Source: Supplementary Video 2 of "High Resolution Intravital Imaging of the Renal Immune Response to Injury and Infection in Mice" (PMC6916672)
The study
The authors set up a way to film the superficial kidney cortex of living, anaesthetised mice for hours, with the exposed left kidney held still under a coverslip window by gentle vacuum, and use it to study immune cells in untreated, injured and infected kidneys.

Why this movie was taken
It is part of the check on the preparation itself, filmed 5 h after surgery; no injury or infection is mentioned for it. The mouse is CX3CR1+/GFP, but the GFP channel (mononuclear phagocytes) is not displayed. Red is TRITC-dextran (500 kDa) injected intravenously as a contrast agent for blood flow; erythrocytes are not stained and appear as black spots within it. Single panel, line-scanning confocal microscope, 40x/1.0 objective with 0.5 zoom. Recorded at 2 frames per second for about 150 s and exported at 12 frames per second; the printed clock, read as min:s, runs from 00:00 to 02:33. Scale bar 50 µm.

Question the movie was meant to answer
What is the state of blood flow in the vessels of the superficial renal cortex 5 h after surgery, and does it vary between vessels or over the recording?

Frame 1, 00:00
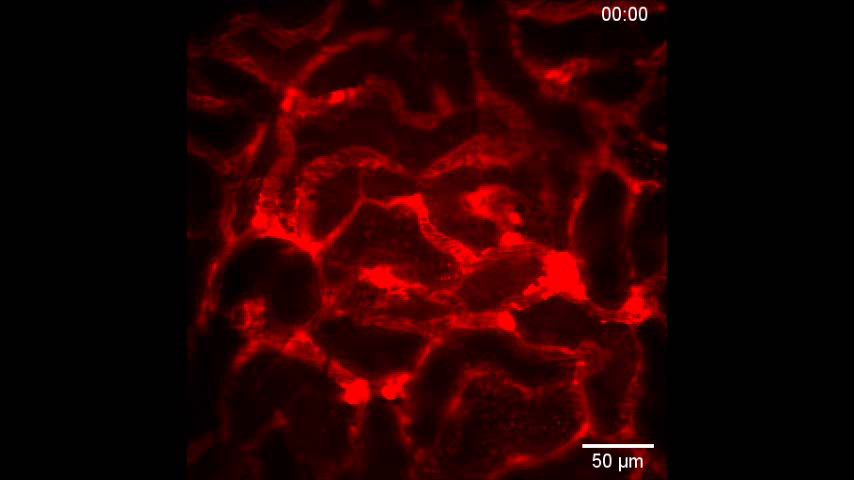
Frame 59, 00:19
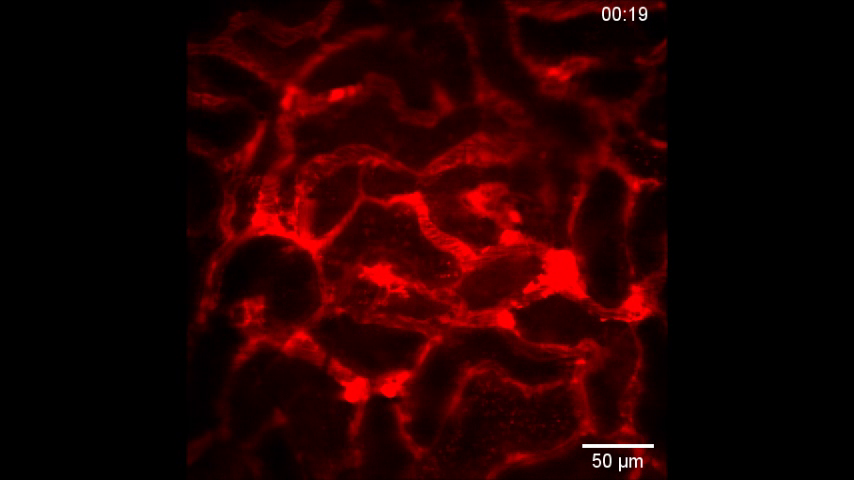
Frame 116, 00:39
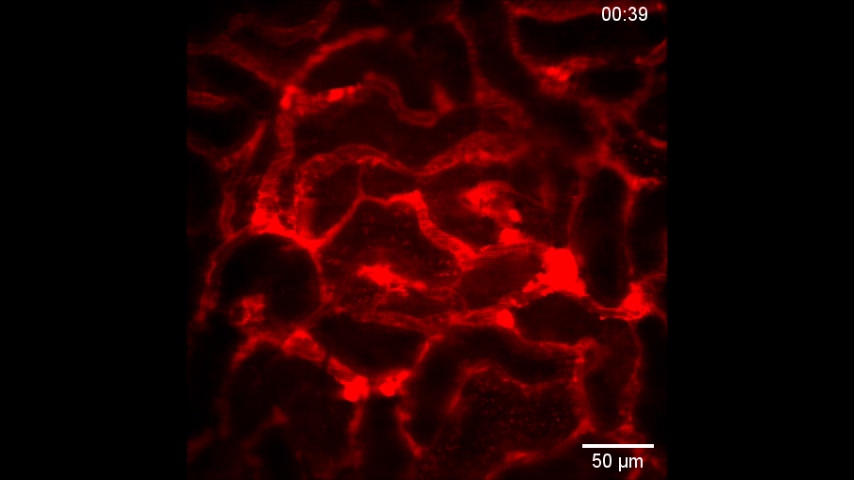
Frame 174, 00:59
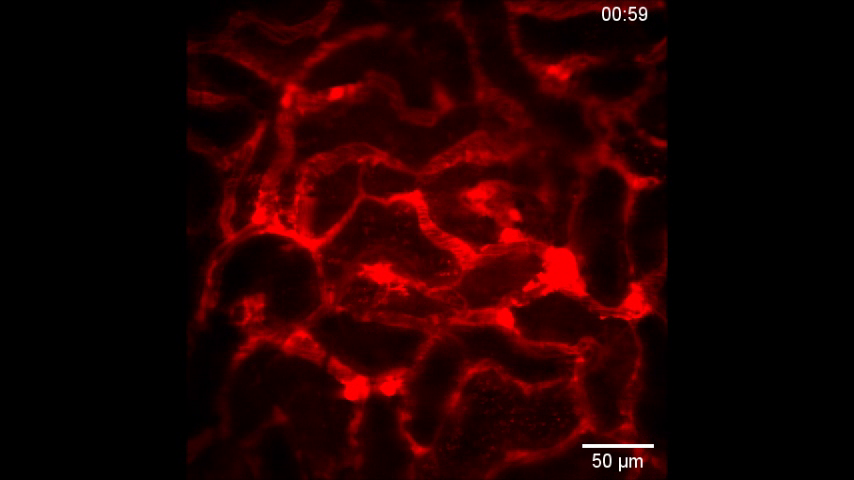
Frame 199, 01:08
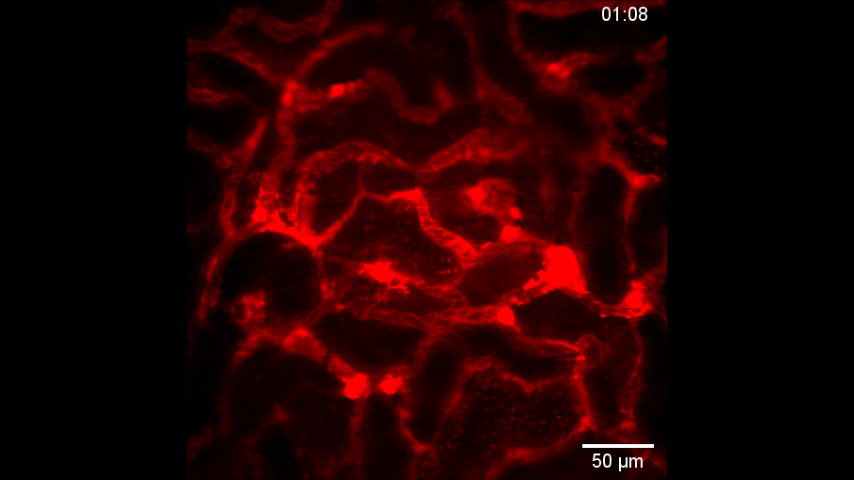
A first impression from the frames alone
Plasma fades in one apparently static capillary but not in another, which questions bleaching as the cause. Seen: the narrow capillary freezes at about 00:20 and fades to a faint line by about 00:56-01:09. The oblique capillary held uniform contents without visible red cells until 00:51, under the same scanning, and is still bright at frame 140. The notes attributed fading to photobleaching. Established: peritubular capillaries take up tubular reabsorbate, which dilutes plasma tracers, and flow normally clears it. Inference: trapped plasma in the narrow vessel may have been diluted by reabsorbed water, or its lumen may have collapsed or filled with red cells, while the oblique vessel may have been slowly renewed by cell-free plasma. If dilution holds, dimming of a stalled capillary would be an optical readout of local fluid uptake. Signal saturation, depth and lumen size could also explain the difference.

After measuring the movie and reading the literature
One stalled kidney capillary fades; two others do not
When blood briefly stopped in one tiny kidney vessel, the dyed plasma in it lost over half its glow within about 45 seconds and brightened the moment flow returned, while two other vessels with no visible movement stayed bright, which makes plain bleaching by the microscope unlikely but leaves the cause, perhaps dilution by reabsorbed fluid, untested.

What could not be tested comes first. The movie has no tubule identity, second tracer or depth series, so the cause stays open. The fading is one event: 1 of 3 capillaries with motionless contents, or 1 of 2 seen to go from moving to still.

In this uninjured kidney, flow in single capillaries stops and starts. The narrow one beside the elongated tubule carries separate red cells upward until about 21 s. The last halts near the upper junction at 27 s; none moves in the segment from 28 to 66 s, and dense flow returns at 72 s.

The trapped plasma dims meanwhile. Relative signal is 0.8 as the last cell enters, 0.67 at 27 s, 0.50 at 35-40 s and 0.40 at 60-67 s. So the first fifth was lost while cells still crept. From 25 s time constants are 8-13 s along the segment, shorter toward the lower end, with no front. After restart, plasma gaps reach 0.91-1.04 of the original.

The contrast the first reader saw holds on one measure: narrow -36% over 24-48 s, a second oblique capillary -2% over 32-56 s, and the named oblique one +11% over 22-51 s, none saturated. Low-motion dextran elsewhere changed by a median -1%, although some of those pixels are edges of large pockets. Simple bleaching should have dimmed all. It survives only if the others were renewed unseen, and the oblique vessel's slow brightening hints that some renewal occurs.

Loss through the open ends predicts dim ends; they were 1% dimmer to 5% brighter than the middle. Round collapse predicts a narrower profile; width stayed 6.4-6.8 px as the peak halved. Flattening in depth is not excluded, and the wider profile after restart could mean distension. Silting by red cells would give a similar final level, but no cell was seen to enter.

Dilution by reabsorbed fluid is the best remaining inference, at about 45%. Supply is ample on assumed rates. Against it, no outflow was seen, the last cell slowed toward the presumed exit, and two still neighbours did not dilute.

The paper reports only no visible major change in flow, and elsewhere links disturbed flow with persistently bright tracer. Stalls are known in brain and obstruction in kidney; only the selective fading was not found in ten searches. Two plasma tracers of unequal photostability, imaged at two laser powers and through depth, would separate the explanations.

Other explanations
Photobleaching normally masked by renewal: about 17%. For: loss grows as flow slows, near-exponential, restored by fresh blood. Against: low had no visible movement at 32-56 s and lost 2.1%, oblique gained 10.9%, other low-motion pixels -1%. It survives if those were renewed by unseen cell-free plasma or by diffusion from adjoining bright pockets; oblique's slow brightening and low's creeping streaks before 32 s hint at some renewal.
Out-of-plane flattening or narrowing: about 18%. Against: FWHM constant while the peak halves; a simulated round collapse narrows the profile by about 10-35%. For: the profile is wider after restart (7.6-7.8 px), possibly distension though moving cells could do this; the vessel is only modestly wider than the thinnest thread (about 5 px). Flattening in depth cannot be excluded without z-stacks.
Red cells silting the lumen: about 8%. For: final level 0.37 is near that of passing cells (0.33-0.54). Against: no cell or front enters between 28 and 66 s.
Loss of tracer through the ends by diffusion: about 5%. The rate is plausible, but the ends should be dimmer and are 1% dimmer to 5% brighter than the middle.
Slow entry of dilute plasma: about 5%; no front seen.
Focus drift or saturation: about 2%.

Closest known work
Nearest opened: PMC10495839 (passages): brain capillary stalls recognised by unchanging red-cell shadows in length-time plots. Same: transient stall, same analysis. Different: brain; no fading of trapped plasma in the passages read. Nearest in organ: PMC8988037 (passages): heterogeneous peritubular flow and obstruction by rouleaux or leukocytes. So the stall is of a known kind; what is left as new is only the selective fading and instant recovery of trapped tracer.
PMC12128961 (passages): mouse peritubular capillaries, FITC-dextran and labelled erythrocytes; perfusion defects; no match for 'stall', 'dilut', 'photobleach'.
PMC6475880 (passages): Microfil capillary filling, no single-capillary dynamics.
PMC5636065 and PMC12340613 (not opened, search abstracts only): microfluidic tubule reabsorption; brain stalls and oxygen.
Ten searches found no report of the fading; they match titles and abstracts only. Plasma dilution along peritubular capillaries is textbook physiology (knowledge, not opened).

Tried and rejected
Automated stall search flagged the narrow vessel region as the largest patch with marked loss; the region of the second oblique vessel was flat. Apparent fading in the left arc, right arc and left-upper vessels was in flowing vessels. First per-position fits from 22 s gave uneven tau (10 to 33 s, and a failed fit at the lower tip) because a cell was still crossing the upper half; refitted from 25 s on normalised signal they are 8-13 s. Diffusive loss through the ends was tested and not supported. Video 12 cannot test the effect because of focus changes.

